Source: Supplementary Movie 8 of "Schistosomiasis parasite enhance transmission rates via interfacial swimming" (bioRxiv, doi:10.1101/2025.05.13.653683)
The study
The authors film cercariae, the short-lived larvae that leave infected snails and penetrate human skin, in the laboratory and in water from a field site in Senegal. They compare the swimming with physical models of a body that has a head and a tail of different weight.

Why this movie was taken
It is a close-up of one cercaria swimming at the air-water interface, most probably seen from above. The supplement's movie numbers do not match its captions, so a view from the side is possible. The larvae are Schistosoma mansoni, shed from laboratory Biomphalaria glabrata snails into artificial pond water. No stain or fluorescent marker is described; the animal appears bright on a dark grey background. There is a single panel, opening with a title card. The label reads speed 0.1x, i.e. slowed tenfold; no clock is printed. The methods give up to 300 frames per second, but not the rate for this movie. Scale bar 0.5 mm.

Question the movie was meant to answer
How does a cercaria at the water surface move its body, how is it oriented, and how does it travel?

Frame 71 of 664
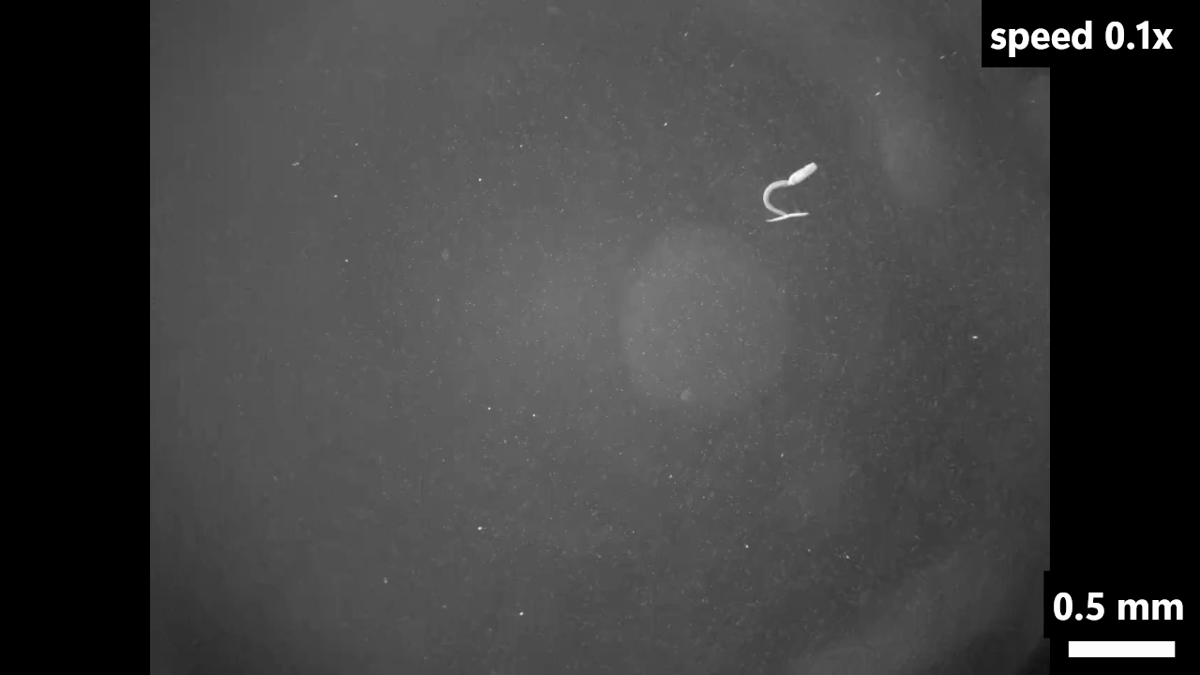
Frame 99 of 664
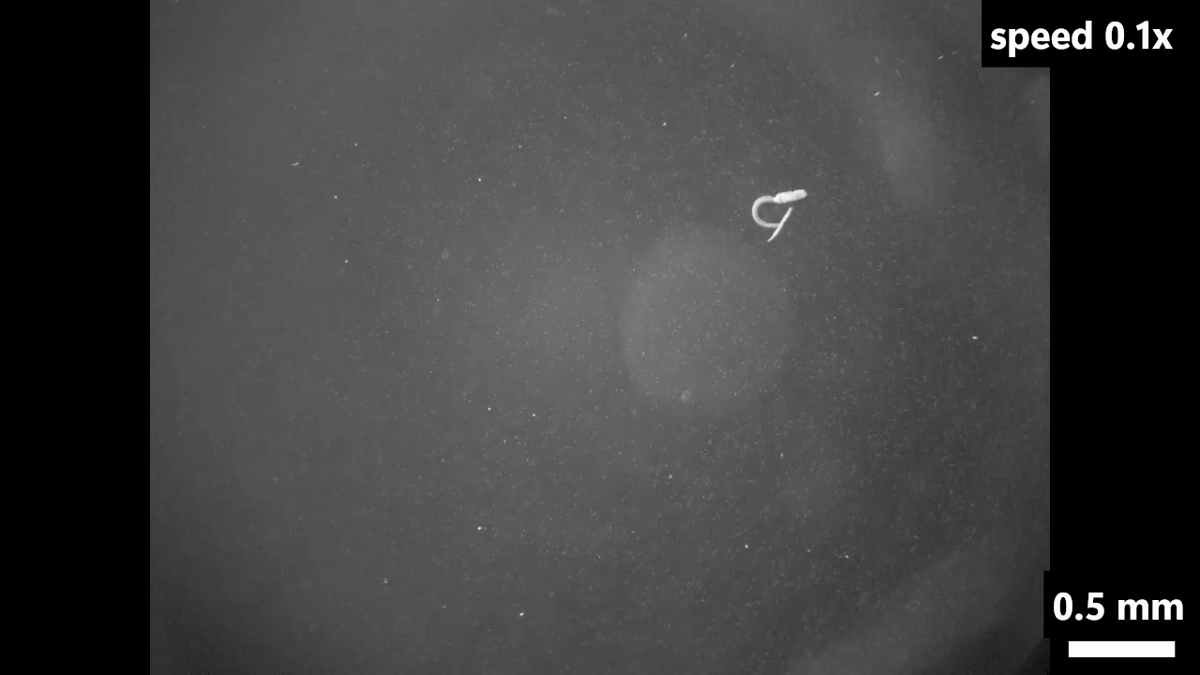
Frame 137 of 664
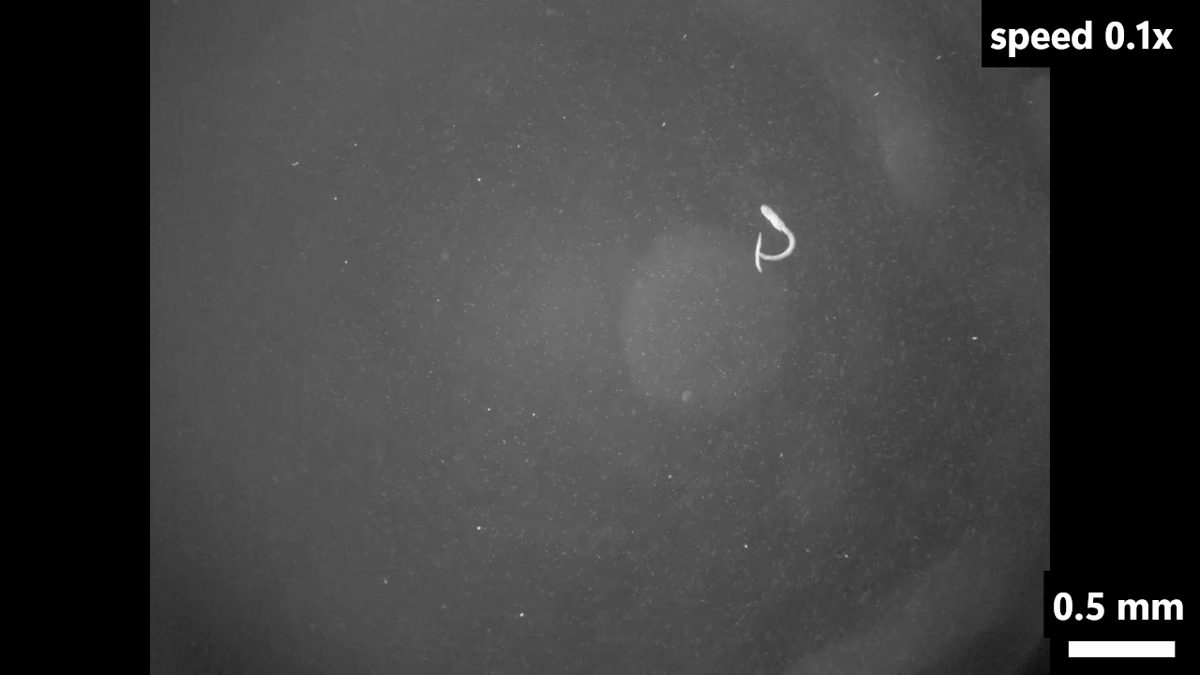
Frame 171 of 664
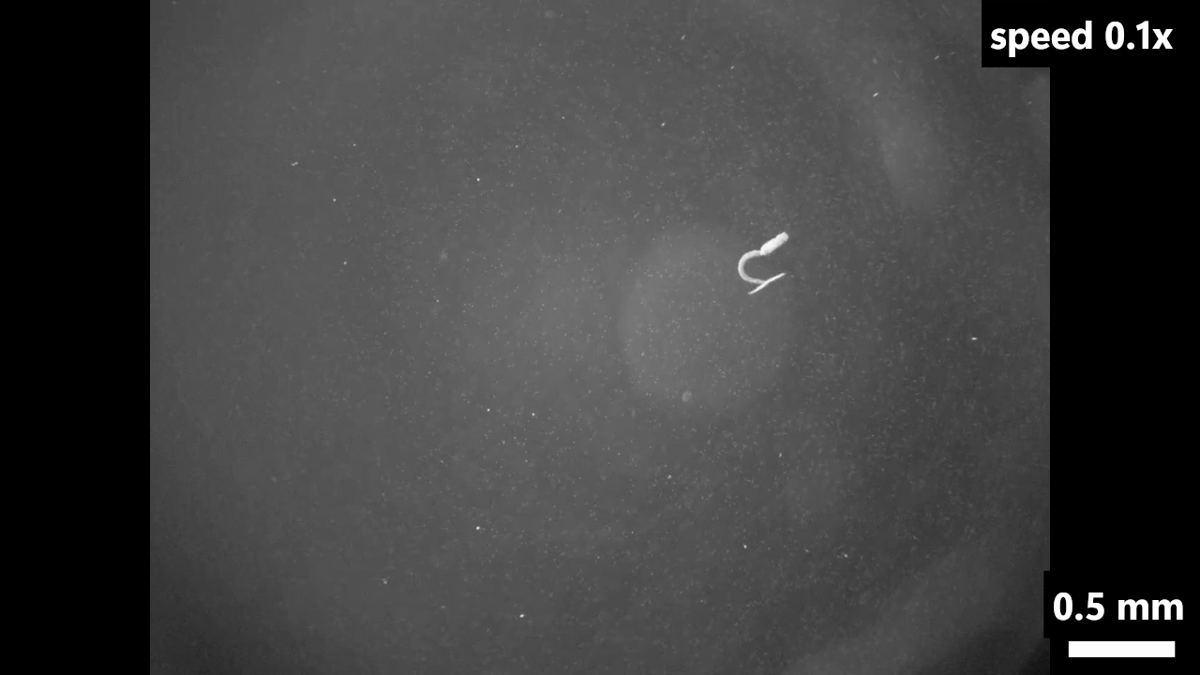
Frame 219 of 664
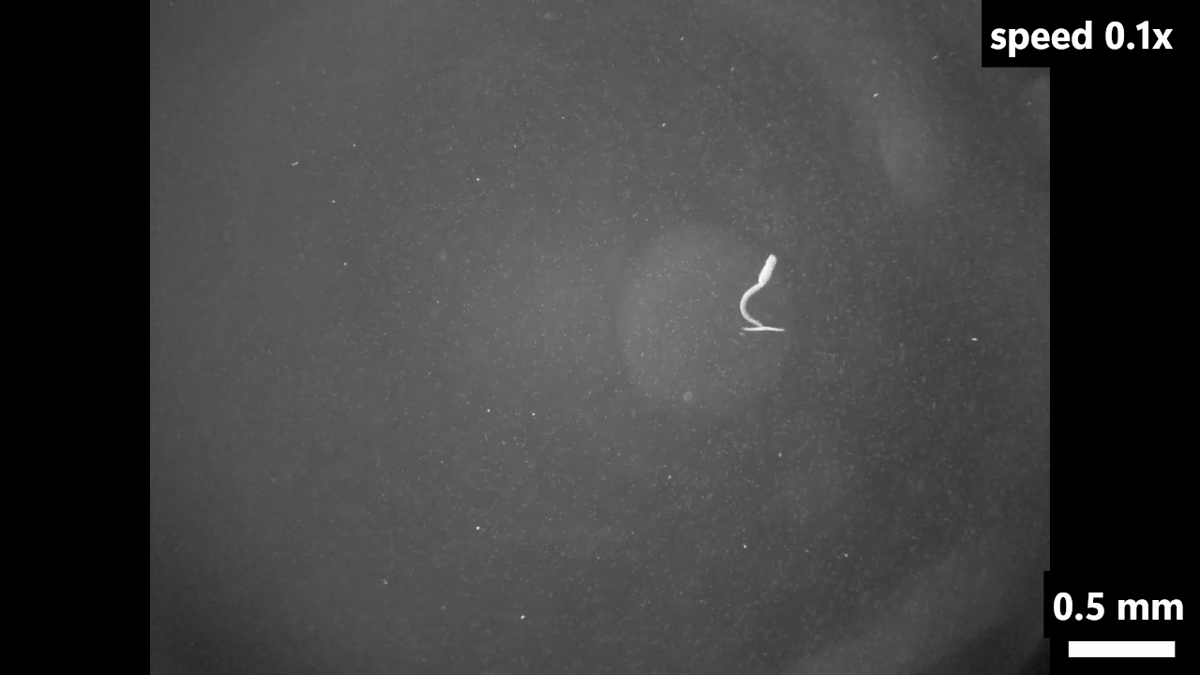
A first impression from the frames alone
A persistent left-right timing bias in the tail beat goes with a slow, one-sided curve of the path. Seen: the hook on one side lasts longer in 22 of 23 beats (about 13.3 against 12.0 frames) and bends about 10° deeper. The course turns toward that hook's hollow by about 60-65° over the run. From coarse positions in the sheets, the heading changes gradually, about 2.5-3° per beat, not in one jump. Continued, this would make a circle with a radius of roughly 1.8 mm, closing in about 130 beats. Known: at low Reynolds number a small left-right asymmetry of a planar stroke gives circular swimming. Inference: a lasting bias between opposed longitudinal muscle sets, or in body build, may set the curvature, and at the surface the animal cannot average it out by rolling. It could keep a larva searching one patch of surface. The bias and the turn are only correlated here, in one animal.

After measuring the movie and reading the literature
Lopsided tail beat accompanies circling in a cercaria
One schistosome larva swimming at the water surface bends its tail slightly longer and deeper to one side and curves toward that side, but whether the lopsided beat causes the curve is unproven, and a simple flat-swimming calculation from its measured shapes does not reproduce the average turn.

A Schistosoma mansoni cercaria swims tail-first at the water surface, throwing its tail into a hook on alternate sides. The first reader reported that one hook lasts longer and bends deeper, and that the path curves toward it. The test that would settle cause, a comparison of many larvae including clockwise ones, cannot be made here: no other movie opened resolves the stroke from above. Everything below is one animal.

I traced the body from head to fork in all 297 decoded frames. The asymmetry is real: 13.2 against 12.2 frames and 154° against 145°, longer in 20 of 22 paired beats and deeper in 20 of 22. It does not change as the animal turns, which argues against a viewing effect. Timing and depth are one property, a mean bend of about 8° in the outer tail. The course turns 62° anticlockwise on a circle of radius about 1.5 mm.

Does the bias cause the curve? The evidence is mixed. A planar resistive-force model reproduces the head swings within a beat (r=0.98), but from the full measured beat it predicts -0.3±0.3° of turning, against 3.1° observed. That null is sensitive to small tracing errors. An offset of the observed size, added to a symmetrised beat, turns the model 1.4° the right way. Beat by beat, head rotation rises with mean bend at one stroke phase (r=0.66, n=23) but not significantly at the other (r=0.27, n=22). Midline heading correlates more strongly, partly because a bent body displaces its own centre; the tail node shows little. The most lopsided beat goes with a 12.6° step in midline heading, but only 4.0-9.5° in head rotation, and the stall expected around frames 487-515 is seen in the midline path and not in the head.

The half-strokes also differ by about 4% in projected length, a possible sign of out-of-plane motion. Chirality near a slip surface, which makes bacteria circle, is therefore a live rival.

The source paper reports surface circling, its direction and radii; this larva lies at the tight end. Circular swimming of cercariae was described in 2008. The passages and figures I examined neither measure stroke asymmetry nor explain the circles. The rule that an asymmetric beat without rolling gives circles is established in sperm. So this is a new case of a known kind, in one larva, cause unproven. Muscle imbalance and patch searching remain untested. In many larvae, the bias should reverse with turning direction and predict radius.

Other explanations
1. Chirality plus the surface, about 30%. Larvae away from the surface spin axially, and a spinning swimmer near a slip surface circles, as E. coli does (PMC5822344). For: the half-strokes differ in projected head-to-fork length by about 4% (t=9.6) after adjusting for lab orientation, so the beat may not be mirror-symmetric and planar; the planar model fails for the mean turn. Against: the paper says surface swimmers lack axial spin; turning co-varies in part with bias; the length difference grows through the run (1.9, 2.8, 4.8 px) while the turning does not. It could be tracing error.
2. The bias is a consequence of turning (uneven drag or surface contact bending a compliant tail), about 15%. For: the gait is elastohydrodynamic. Against: nothing here separates the two.
3. Camera tilt or segmentation, under 5% for the bias: it stays constant while heading turns 62°, and shows in timing as well as depth.
4. Local flow, wall or meniscus, about 5%: specks drift about 3 px in total while the larva travels about 390 px; head axis and course rotate together. Rotational flow at the larva was not measured.

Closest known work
Nearest in the organism: PMC2632657 (opened). S. mansoni/S. rodhaini cercariae; lists tail-first 'circular line' swimming in a definite circle; passages read give no stroke kinematics.
Nearest in mechanism: PMC4354980 (opened). Mouse sperm that do not roll swim circles dictated by flagellar asymmetry; rolling averages this to a line. Same idea, different organism.
PMC8249298 (opened): sperm; an asymmetric planar beat gives a circle, a symmetric non-planar one a twisted ribbon.
PMC5822344 (opened): E. coli at an air-liquid interface, mostly counter-clockwise; the rival mechanism.
PMC5680276 (abstract only): second-harmonic beat asymmetry steers human sperm.
Left as new: the measured left-right bias in a circling cercaria, n=1. Four searches on cercarial swimming returned nothing on it; they cover PMC open titles and abstracts only, and the group's earlier gait paper (reference 23) was not read.

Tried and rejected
Timing and depth as two separate biases: rejected, one offset explains both.
Purely gradual turning: not upheld for the midline path (one 12.6° step), though head rotation at matched phase shows a smaller step (4.0-9.5°).
Midline-centroid r=0.88 (no permutation of 5000 as large) as decisive: rejected, since single-beat heading gives r=-0.04 for the tail node and 0.14 for the head.
Per-beat agreement of model and observation (r about 0.76) as evidence: set aside, both share phase-timing noise.
Handedness from movie 6: 13 clockwise against 5 anticlockwise in my tracks, and median radius 0.95 mm, both unlike the paper (mostly anticlockwise, 4.4 mm). Not relied on: few tracks, linking not checked by eye, possible double counting, image mirroring unknown.

